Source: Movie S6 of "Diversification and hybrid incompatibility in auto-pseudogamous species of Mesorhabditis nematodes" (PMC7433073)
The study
The authors collect and culture strains of Mesorhabditis nematodes, cross males and females of different strains, and examine the resulting embryos. In M. belari, females need sperm to activate their eggs, but most eggs do not use the sperm DNA and develop into females from the mother's genome alone; rare eggs use the sperm DNA and become males.

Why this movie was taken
It follows one embryo from a cross between an M. simplex JU2864 female and an M. belari JU2817 male, to be compared with wild-type embryos of each species filmed in the same way. The single panel shows one embryo, mounted between slide and coverslip, by time-lapse DIC (transmitted light). There is no fluorescent marker, so grey levels show relief and texture, not a specific molecule. The printed clock runs from 0 to 2360 s, about 5 s per frame over 473 frames. No scale bar is visible in the frames seen, and the embryo's orientation is not stated.

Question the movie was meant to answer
What happens inside an egg of one species after mating with a male of another, and how does it compare with a wild-type embryo?

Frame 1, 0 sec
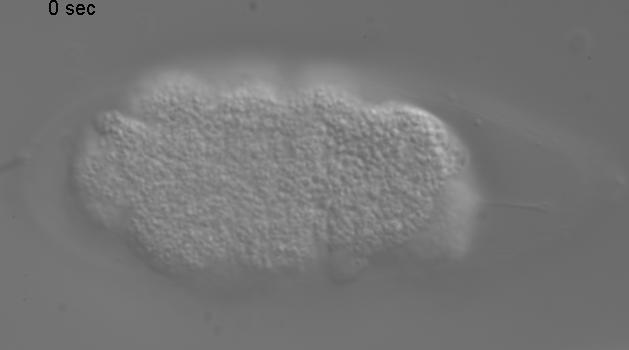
This is a single nematode egg, an M. simplex oocyte from a mother mated with an M. belari male. Its cytoplasm is packed with granules, probably yolk and lipid, which give the DIC texture, so a nucleus should appear as a smooth, granule-free disc. In nematodes generally, sperm entry triggers completion of meiosis and eggshell formation, and the sperm usually supplies the centrioles that build the first spindle. In M. belari, most eggs need this trigger but leave the sperm DNA condensed and unused (PMC10456839), so one maternal pronucleus drives development; in the rare male-producing eggs, a paternal pronucleus joins it. The cross asks whether foreign sperm can activate this egg, and whether its DNA forms a pronucleus.

The egg appears to be at an early, undivided stage. I see no clear pronucleus, which fits meiosis or the period just after, though a nucleus could lie outside this focal plane. The cortex is lobed and indented along its edges, probably from actomyosin contraction. A pale, blurred bulge at one end is probably cytoplasm lying out of focus rather than a granule-free zone. A faint transverse line could be a surface fold; it is not evidence of cleavage. A wide space separates the egg from a faint outer envelope, probably the eggshell. Fertilisation itself is not visible here.

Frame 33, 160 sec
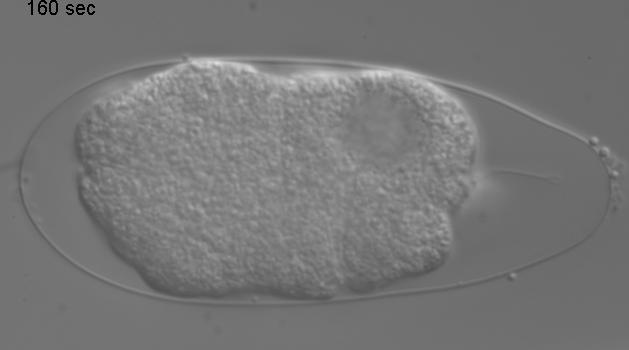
The egg contains a pronucleus: a single large, smooth disc near the cortex, close to the end facing the wide space in the shell. Nuclei exclude yolk granules, so they look smooth in DIC. Its edge is round and fairly sharp from about 55 to 95 s and encloses a small round body, which fits an intact nuclear envelope rather than a yolk-free spindle region. The disc comes into view within 35 s as focus changes, so it was probably already present at the start. That revises my reading of meiosis or just after: the egg has probably completed meiosis, consistent with activation. Its softer rim and smaller outline at 160 s are probably focal.

No second pronucleus is visible. One maternal pronucleus would fit sperm DNA going unused, but another could lie out of plane, and DIC cannot reveal parental origin.

The cortex is active: a notch beside the pronucleus deepens by 55–80 s and relaxes by 160 s, while the nearby end becomes indented. In *C. elegans* zygotes, actomyosin drives such ruffling, probably here too. These furrows are shifting and do not divide the egg.

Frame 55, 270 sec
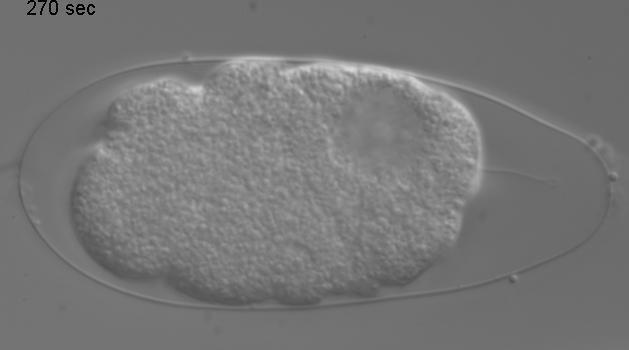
The egg holds an intact interphase pronucleus: from 180 to 250 s the smooth zone keeps a sharp, round edge, and depending on the plane one to three small round bodies show inside it, probably nucleoli, less likely condensed chromatin. The wild-type M. simplex pronucleus filmed for the same paper carries similar round bodies. The pronucleus stays beside the cortex and has not begun moving inward. Its apparent enlargement coincides with a focus shift, so growth remains unproven. Still only one is visible.

The cortex keeps contracting, but in new places. The broad dip beside the pronucleus fills by about 195 s; a furrow then appears on the same flank nearer the opposite end at 235 s and deepens through 270 s, when that end is also indented. Meanwhile the end next to the pronucleus rounds up. In *C. elegans*, ruffling fades at the future posterior during polarization; something similar is possible here, but furrows have been shifting throughout and some persist along the other flank, so this could be temporary.

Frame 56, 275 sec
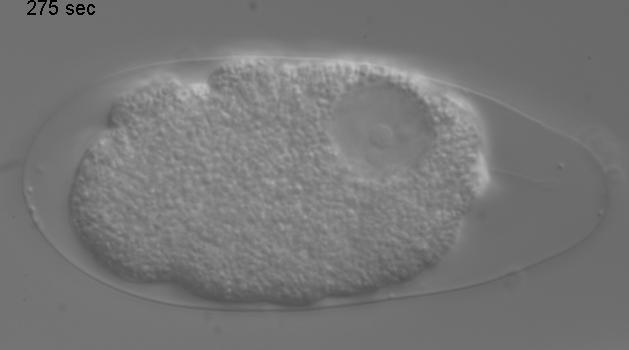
The egg's pronucleus is still intact and in interphase, and the egg itself barely changes in these 5 s. The abrupt sharpening of the nucleus is a focal shift, so it shows neither growth nor nuclear envelope assembly.

This plane does show the nuclear contents better. The pronucleus spans about a quarter of the egg's length, so it has probably been importing proteins and swelling for some time. Its interior is smooth around a round body with a distinct rim, which looks more like a nucleolus than the condensed chromatin I also considered. No condensed chromosomes are evident, so the egg probably has not reached late prophase, although DIC could miss early condensation.

The pronucleus remains beside the cortex, and no second one appears even in this plane. That still fits unused sperm DNA but does not prove it. The furrows near the opposite end persist, so cortical contractility has not yet relaxed there.

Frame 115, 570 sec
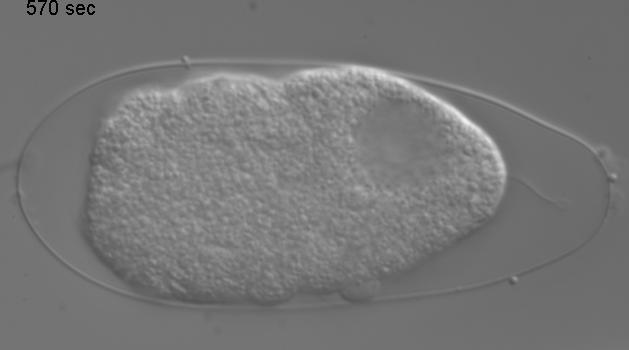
The egg stays in interphase with one pronucleus for another five minutes, while its cortex keeps contracting vigorously. The pronucleus remains intact and keeps its place near the same end. It shifts a little only as the egg's outline shifts, so I see no clear inward migration. Its nucleolus-like body is distinct at 375 s and again at 520–535 s, then hard to see by 570 s as focus drifts. Because it returns after earlier blurred planes, its disappearance says nothing about nucleolar breakdown, and prophase is not established.

The cortex remodels within tens of seconds. The pronuclear end is drawn into a cone from about 285 s, longest at 305–315 s, and is rounded by 375 s; a deep notch beside it at 500–555 s is gone by 570 s. The cone points toward a thin strand in the shell space, perhaps a membrane tether. Smooth bulges on one flank at 520–570 s are probably blebs, though a polar body is possible.

These returning furrows show that this end was not yet lastingly quiet, so polarization is not established before 555 s. Still no second pronucleus is visible.

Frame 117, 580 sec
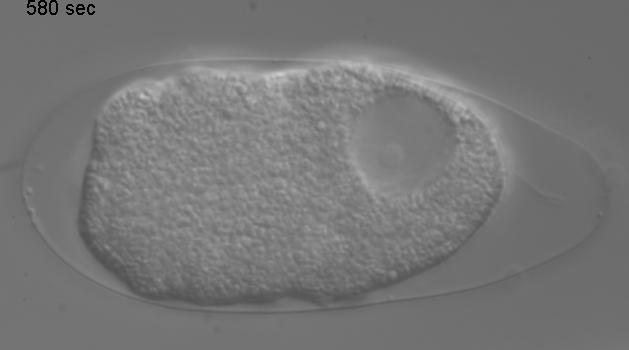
The egg is still in interphase, and its single pronucleus has an intact envelope: at 580 s a sharp, nearly circular border separates smooth nucleoplasm from the yolk granules. The border and contents become clear in one 5 s step as the focus changes, so this is neither sudden growth nor envelope assembly.

The nucleolus-like body is visible again as a small round disc, which confirms that its fading by 570 s was focal. No condensed chromosomes are evident, and nothing yet indicates mitotic entry.

The pronucleus still spans about a quarter of the egg's length, as at 275 s, so any swelling since then has probably been modest. It stays close to the cortex at the same end, without clear inward migration. The cortex around it, notched less than half a minute ago, is now smooth. The two flank bulges persist at 575 s but are not seen at 580 s; they probably lie at another depth, so retraction cannot be claimed. No second pronucleus appears in this plane either.

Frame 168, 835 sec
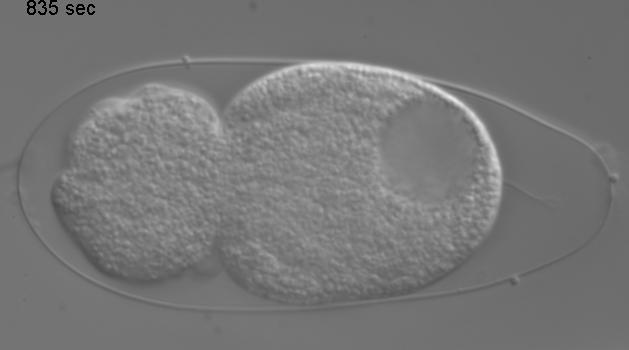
The egg is polarizing: its cortex has split into a smooth domain around the pronucleus and a contractile domain at the opposite end. Shallow paired notches at 620 s weaken by 665 s, then deepen after 710 s into a waist that nearly encircles the egg in outline by 835 s. The pronuclear side becomes rounded and smooth, while the other end stays lobed. From 720 s the boundary moves toward that ruffled end by about a tenth of the egg's length, so the smooth domain expands. In *C. elegans*, actomyosin flows away from the future posterior in this way; a similar flow probably works here. The waist is most likely a pseudocleavage furrow, because the only visible nucleus remains intact.

The pronucleus moves toward the smooth, probably posterior end by about 5% of the egg's length, mostly between 580 and 690 s, just as the smooth domain forms. Cytoplasm streaming opposite to the cortex probably carries it. In the wild-type M. simplex embryo filmed for the same paper the pronucleus also travels to the smooth end, so this step looks normal. A sperm-derived cue cannot be seen, nor a second pronucleus. The nucleolus-like body is visible to about 740 s and lost from about 775 s; focus or early prophase could explain this.

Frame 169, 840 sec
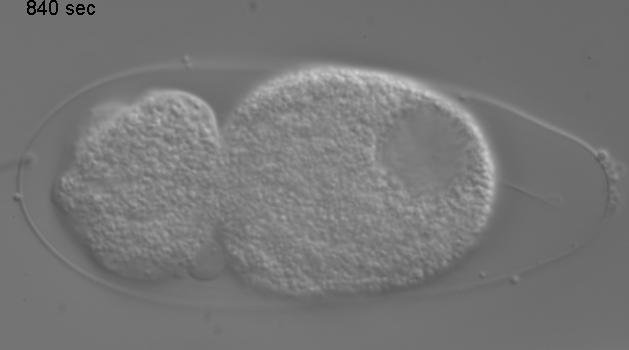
The egg barely changes in these 5 s: the waist stays open at its centre, the cortex beside the pronucleus stays smooth, and the opposite end remains lobed. That fits a pseudocleavage furrow holding its position, although one such step cannot show whether it is still tightening.

The pronucleus keeps its place near the probable posterior cortex. Its border is diffuse and no nucleolus-like body shows, but the focus has shifted, so neither prophase nor envelope breakdown can be claimed.

Granules between the pronucleus and that cortex line up in short rows at right angles to the surface, already hinted at 835 s. They run along the posterior cortex and do not converge on a point. In wild-type M. simplex filmed for the same paper, an aster shows as a clear patch beside the pronucleus with granule rows radiating from it, and I see none here. The rows may reflect cortical flow or peripheral microtubules; they are not evidence of a centrosome.

A small, smooth, granule-free body sits in the waist on one flank, faint at 835 s and clearer now through focus. It may be a polar body, or a bleb like those at 570 s. No second pronucleus is evident.

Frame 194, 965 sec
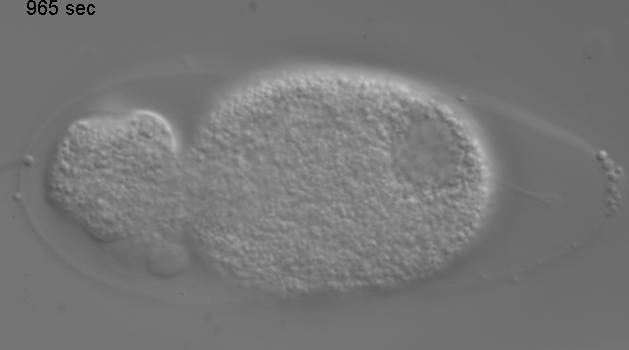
The egg is extending its smooth posterior domain at the expense of the contractile end. The waist travels steadily toward the probable anterior pole, by almost a tenth of the egg's length in 125 s, leaving rounded, quiet cortex behind it. The anterior lobe keeps changing its bulges and looks smaller, although the focus also drifts. Actomyosin flowing anteriorly probably drives this. Granular cytoplasm still crosses the neck, so the egg remains one cell, and the moving furrow strengthens the pseudocleavage reading.

The smooth body beside the waist travels with it and persists throughout, which favours a polar body carried by the surface over a short-lived bleb, though neither is proven.

The pronucleus stays near the posterior cortex. Its clear area shrinks and its border becomes granular by 965 s; the focal plane is probably leaving the nucleus, but early envelope breakdown cannot be excluded. I see no condensed chromosomes, spindle or second pronucleus.

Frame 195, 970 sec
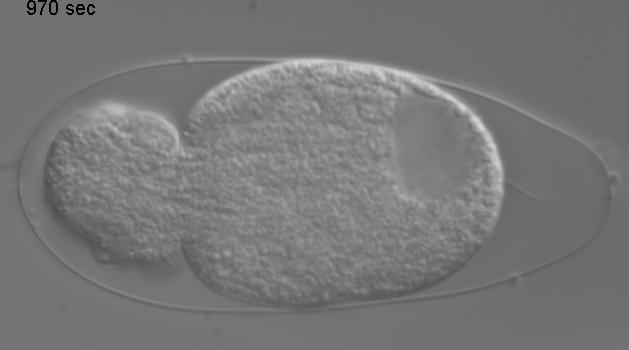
The egg keeps its large pronucleus beside the posterior cortex, so the shrinkage I described at 965 s was focal, and that frame is no longer evidence for envelope breakdown. The abrupt change in 5 s, with the eggshell sharpening too, is a jump to another focal plane, not nuclear growth.

The nucleus may still be approaching mitosis. Its yolk-free area is now uniform, without the nucleolus-like body seen at 580 s, and its outline is less circular, flattened on the side facing the egg's centre. Nucleolar loss in prophase and pushing by microtubules could produce this, but I see no condensed chromosomes, centrosomes or spindle, and the body may lie at another depth.

The neck is clearly open in this plane, over a third of the posterior domain's width, with granular cytoplasm continuous through it, as expected for pseudocleavage. The smooth body beside the waist is out of view, probably through focus. No second pronucleus appears.

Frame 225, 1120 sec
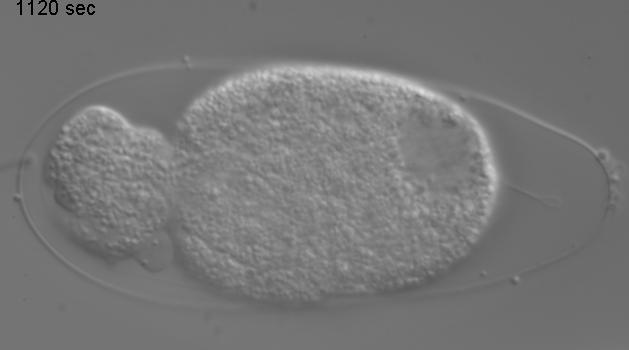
The egg's waist advances much more slowly while its anterior cortex keeps contracting: the smooth posterior domain gains only about 3% of the egg's length in 150 s, against nearly 9% in the preceding two minutes, while the anterior lobe is repeatedly reshaped. A second notch cuts into that lobe beside the waist at 1070–1095 s, pinching out a small granular bulge, then becomes shallower by 1120 s. Cortical flow has probably slowed while local actomyosin contractions continue. Granular cytoplasm still joins the two domains and no second nucleus is visible, so this remains pseudocleavage.

The smooth body beside the waist, hidden by focus at 970 s, returns and stays in place through 1120 s, with a few tiny inclusions, while the neighbouring cortex changes shape. That strengthens the polar-body reading, although a long-lived bleb remains possible.

The pronucleus has not migrated from the posterior cortex. Its clear area becomes smaller and granular by 1120 s, but the eggshell also blurs, so focus probably explains this; envelope breakdown is not established. No condensed chromosomes, spindle or second pronucleus are evident.

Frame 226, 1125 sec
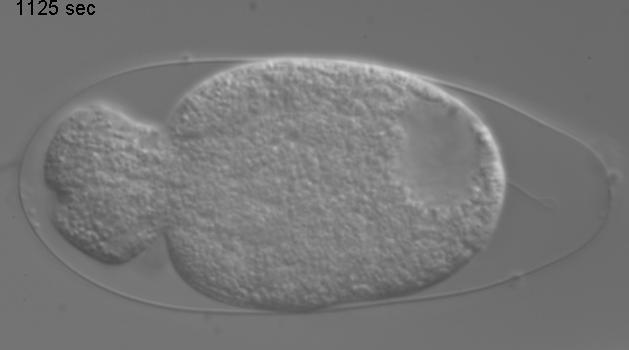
The egg still has its large nuclear region against the posterior cortex, so the shrinkage by 1120 s was focal; the eggshell sharpens in the same 5 s step, which rules this out as evidence of sudden nuclear growth.

The region's form does suggest that the nucleus is nearing, or entering, mitosis. At 580 s it was a crisp circle with a nucleolus-like body. Now it is a uniform oval, longer along the nearby cortex, and granules meet it without a continuous sharp rim. Nucleolar loss and a softening envelope would produce this, and breakdown may even have begun, but a tilted or off-centre focal plane could too. No condensed chromosomes, centrosomes or spindle are visible.

The neck remains open, at well over a third of the posterior domain's width, with granular cytoplasm running through it, so this is still pseudocleavage. The smooth body beside the waist is now barely visible, probably through focus. No second pronucleus appears in this plane.

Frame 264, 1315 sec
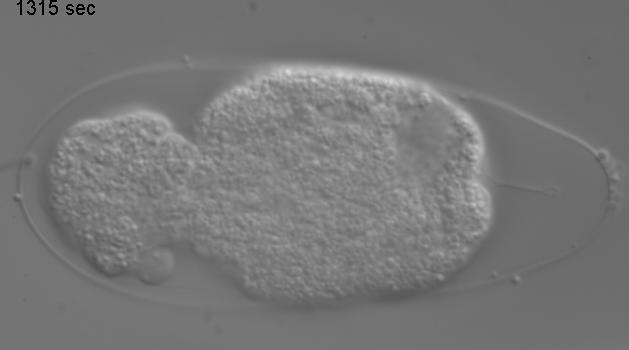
The egg starts to relax its waist while its posterior cortex, quiet for ten minutes, contracts again, and it has probably entered mitosis. The smooth posterior cortex persists to about 1220 s, then flattens by 1250 s, becomes angular at 1285 s, and carries a distinct notch and granular bulge beside the nuclear region by 1305–1315 s. Renewed actomyosin contraction, or microtubules pulling on the cortex, could cause this. Meanwhile the waist shifts back toward the posterior and opens into a gentler slope on one flank, so the pseudocleavage furrow is probably relaxing. Broad granular cytoplasm still joins the domains. In wild-type M. simplex filmed for the same paper, the waist also relaxes and ruffling returns around mitotic entry.

The nuclear region loses its oval form: by 1220–1250 s it is angular, with a narrow extension along the posterior side, while the eggshell remains sharp. Focus therefore does not easily explain the distortion, which favours envelope breakdown. It still lies against the posterior cortex, whereas the wild-type pronucleus has by this stage moved to the centre between two asters. Its later shrinkage and granularity coincide with defocus. No spindle, condensed chromosomes or second pronucleus are clear.

The smooth body stays at the waist, still consistent with a polar body.

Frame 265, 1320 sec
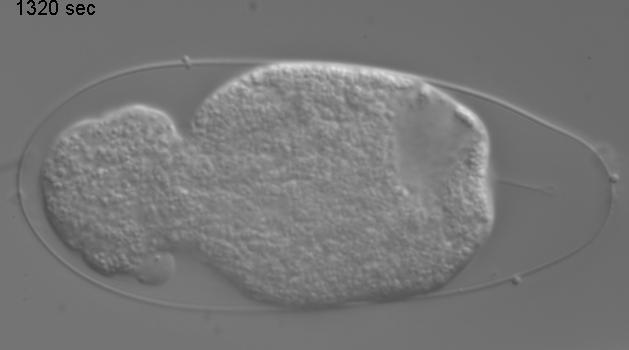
The egg has probably passed nuclear envelope breakdown. Its yolk-free region is now angular, with no continuous rim: one side is fairly straight toward the egg's centre, while the posterior side slants and tapers away from the nearest flank. An intact nucleus under its own tension should stay rounder, as at 580 s, so this shape better fits nucleoplasm mixing with cytoplasm, perhaps around a forming spindle. Pushing by the cortex could also distort an intact nucleus. The region's larger, clearer appearance is focal, since the eggshell sharpens in the same 5 s.

The posterior notch and bulge I described at 1315 s are absent from this plane, where that cortex is nearly straight. They were probably local to another depth, so they are weaker evidence for a general cortical change.

The neck remains broad and granular, so no division has begun. Chromosomes, spindle poles and a second pronucleus are still not visible.

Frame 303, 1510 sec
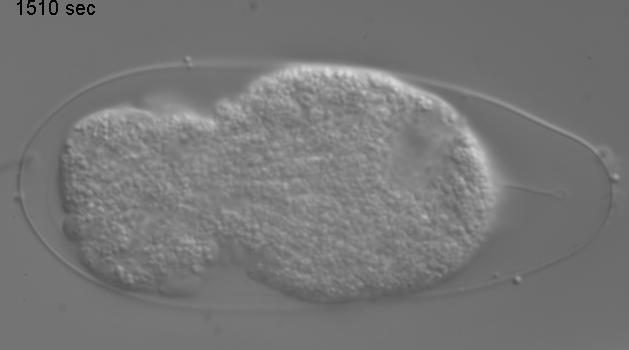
The egg has largely relaxed its pseudocleavage furrow, then begun to indent again at a different place. The deep waist persists to 1385 s, becomes shallower from 1415 s, and by 1445–1480 s one flank is almost a continuous slope, with broad cytoplasm joining the domains. The anterior lobe thus regains volume as cortical tension at the neck probably falls. From about 1465 to 1510 s a cleft with small blebs opens on the other flank, posterior to the presumed polar body, which now sits on the anterior lobe; a shallower notch forms opposite. This could begin cytokinesis, but without a visible anaphase spindle renewed ruffling is equally plausible. Wild-type M. simplex embryos filmed for the same paper also ruffle during mitosis, but around a plain, centred spindle.

The yolk-free region narrows and is small and granular by 1510 s, but the whole egg drifts out of focus over the same interval, so this narrowing does not bear on envelope breakdown. Rows of granules run lengthwise through the neck, probably aligned by flow or stretching. Chromosomes and a second pronucleus remain unseen.

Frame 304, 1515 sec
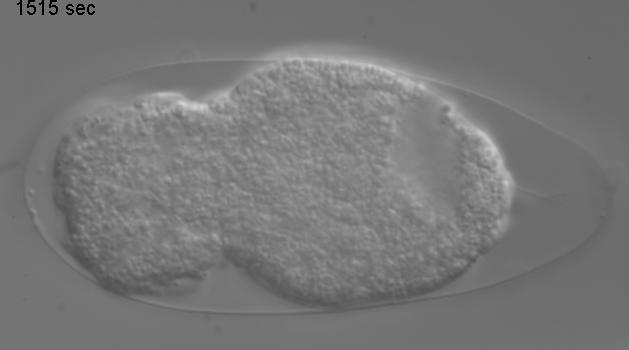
The egg probably has a mitotic apparatus, or the remains of its nucleus, spread along the posterior side: its yolk-free region is now a smooth, oblique band, about twice as long as wide, reaching almost to one flank and tapering toward the egg's interior. It has no continuous rim or nucleolus-like body. An intact nucleus would rarely stretch this far, so envelope breakdown is now more likely, and microtubules of a spindle could be excluding the granules. No poles or chromosomes are visible, so neither spindle orientation nor anaphase can be read. A wild-type M. simplex spindle, filmed for the same paper, also lengthens the clear region, but at the egg's centre and with granules radiating from both ends; I see no such asters here.

The band's sudden size is focal, since the eggshell also changes sharpness in these 5 s.

The cleft on one flank and the shallower notch opposite persist in this plane, but the neck exceeds half the posterior domain's width. Cytokinesis is not established, and no second pronucleus appears.

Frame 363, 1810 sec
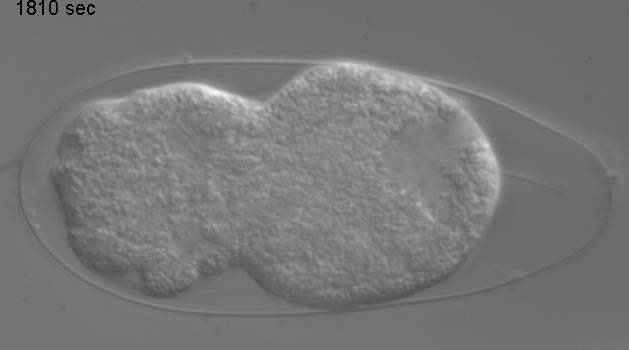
The egg is pseudocleaved and polarized but still has not divided. Posterior cortex, briefly drawn to a point at 1515–1550 s, becomes smooth and round again, while the anterior lobe keeps budding short-lived granular bulges. Notches on the two flanks repeatedly shift and reshape, narrowing the neck to about half the posterior domain's width at 1760 s, then letting it widen to nearly 60% by 1810 s. A cytokinetic ring normally keeps tightening, so cycling actomyosin contractions fit better than cytokinesis.

The yolk-free region stays near the posterior cortex, shortening from an oblique band into an angular, partly granular area with a tapering tail. Granules invade it from about 1655 s, and at 1685–1785 s it is open to the cortex on one flank with no rim between them, which strengthens the case for envelope breakdown. No poles, separated chromosomes or elongating spindle appear. In wild-type M. simplex filmed for the same paper, about ten minutes pass between loss of the round nucleus and the cleavage furrow, with a centred, two-aster spindle plain for most of that time. Here eight minutes have passed since I judged breakdown probable, so the missing asters are more telling than the delay: mitosis may be failing, perhaps without a working centrosome pair. Faint granule-poor patches in the anterior lobe lack nuclear borders, so they do not establish a second pronucleus.

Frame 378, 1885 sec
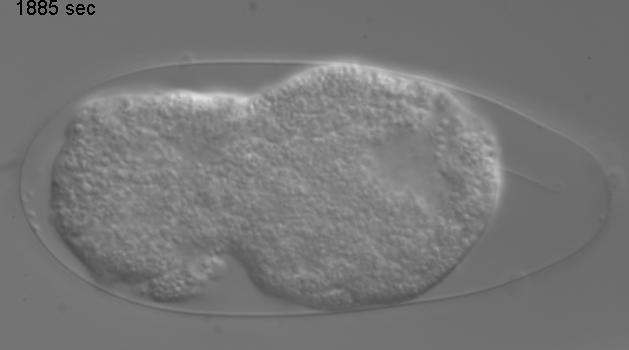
The egg goes through another contraction and partial relaxation without dividing. Its neck tightens to roughly half the posterior domain's width at 1835 s, as one flank's notch deepens, then reopens to about 55–60% as that notch flattens into a shallow step by 1885 s. The opposite notch persists, so tension is released unevenly. This reversal again fits cycling actomyosin better than a cytokinetic ring.

The anterior lobe fills out as the notch opens: its indented tip pushes outward by 1850 s, then broadens into a smoother contour, leaving granular blebs mainly beside the persistent notch. Local relaxation probably lets cytoplasm move forward. Lengthwise granule rows from the closing notch at 1820–1870 s fit flow or shear, though a surface fold could look similar.

The centre of the yolk-free region lies farther from the posterior pole at 1885 s, by about 3% of the egg's length. The focus changed too, so this small inward shift is only suggestive. No spindle poles, asters, separated chromosomes or second pronucleus are visible, leaving delayed or failed mitosis unresolved.

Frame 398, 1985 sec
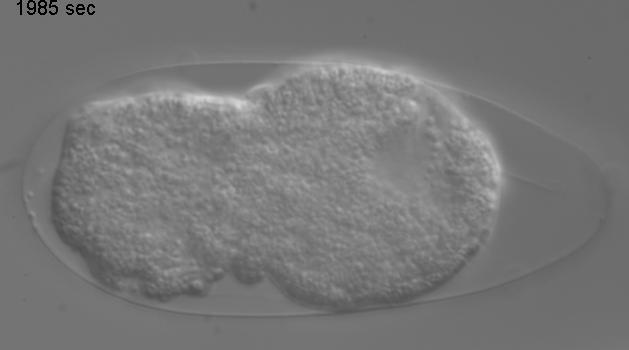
The egg is still one cell, and its yolk-free region still does not look like an enclosed nucleus. Through 1900–1950 s it remains joined to the posterior cortex on one flank by a smooth corridor, as it was at 1685–1785 s, with no rim between them. An intact nucleus would keep a boundary, so envelope breakdown remains the better reading. Microtubules, perhaps a spindle or aster near the cortex, could be excluding granules, although clear cytoplasm beside a distorted nucleus could look similar. The bulk of the region stays slightly farther from the posterior pole than at 1810 s, so the inward shift may be real; the corridor only trails behind it. The smaller patch at 1985 s coincides with defocus.

The cortex still contracts at both ends: a cleft opens at the anterior tip by 1935–1950 s and is nearly gone by 1985 s, and the posterior contour turns angular at 1970 s. Small blebs collect in the persistent notch, but the neck stays broad, so no cleavage is under way. Poles, separated chromosomes and a second pronucleus remain unseen; slow or failing mitosis remains possible.

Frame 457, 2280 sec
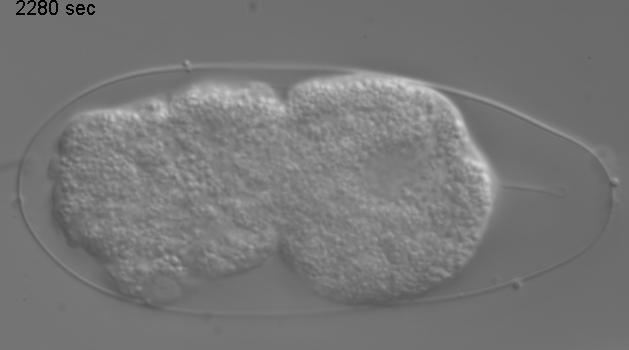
The egg starts another round of furrowing, still without an established division. Until about 2230 s one flank is only shallowly stepped; from 2260 to 2280 s a narrow cleft cuts in directly opposite the persistent notch, leaving the neck near 60% of the posterior domain's width. The waist also lies nearer the posterior than before, by at least 5% of the egg's length. Paired, aligned furrows could begin cytokinesis, but with no visible spindle and several earlier reversals, cycling actomyosin remains likelier.

The yolk-free region drifts a little farther inward and becomes smaller. Its clear extension toward the flank persists to about 2180 s, then the region looks rounder and mostly detached from the cortex by 2230 s. No rim or nucleolus-like body returns, so this need not be a re-formed nucleus; stalled mitosis and a distorted nucleus both remain possible. Its faintness at 2280 s coincides with refocusing.

A small, rimmed body beneath the anterior flank, suggested at 2095 s, is clear at 2280 s. It sits on the flank that earlier carried the presumed polar body, so it is probably the same one; a bleb or small nucleus cannot be excluded, and it does not establish a second pronucleus.

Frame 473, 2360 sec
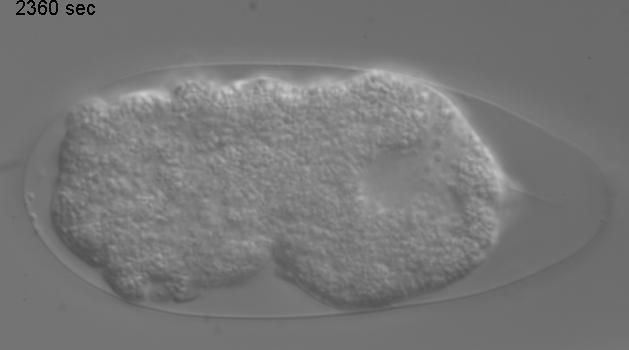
The egg ends the movie undivided, and its latest furrow pair does not behave like a closing cytokinetic ring. From 2280 to 2345 s, the narrow cleft opposite the persistent notch broadens into a bleb-filled depression, while the neck stays near 60% of the posterior domain's width. By 2360 s that flank is almost continuous, but the focus moved too, so full relaxation is unproven. Cycling actomyosin remains the best explanation.

The yolk-free region is still single and in the posterior half, but smaller, and about a tenth of the egg's length farther from the posterior pole than at 1200 s. In the final plane it is well defined toward the egg's interior but fades into scattered granules on the posterior side, without a continuous rim or nucleolus-like body. Envelope breakdown with stalled mitosis is the likelier reading, though a distorted nucleus remains possible. The rimmed body beneath the anterior flank blurs away, probably through focus.

The egg therefore polarized but did not divide in 39 minutes, with no spindle or second pronucleus seen. The wild-type M. simplex embryo filmed for the same paper cleaves about 21 minutes after its posterior cortex becomes smooth, from a centred spindle with two large asters; this egg has had about 29 minutes and shows neither asters nor centring. Foreign sperm may have failed to supply working centrosomes, but only a DNA or centrosome marker could test that.

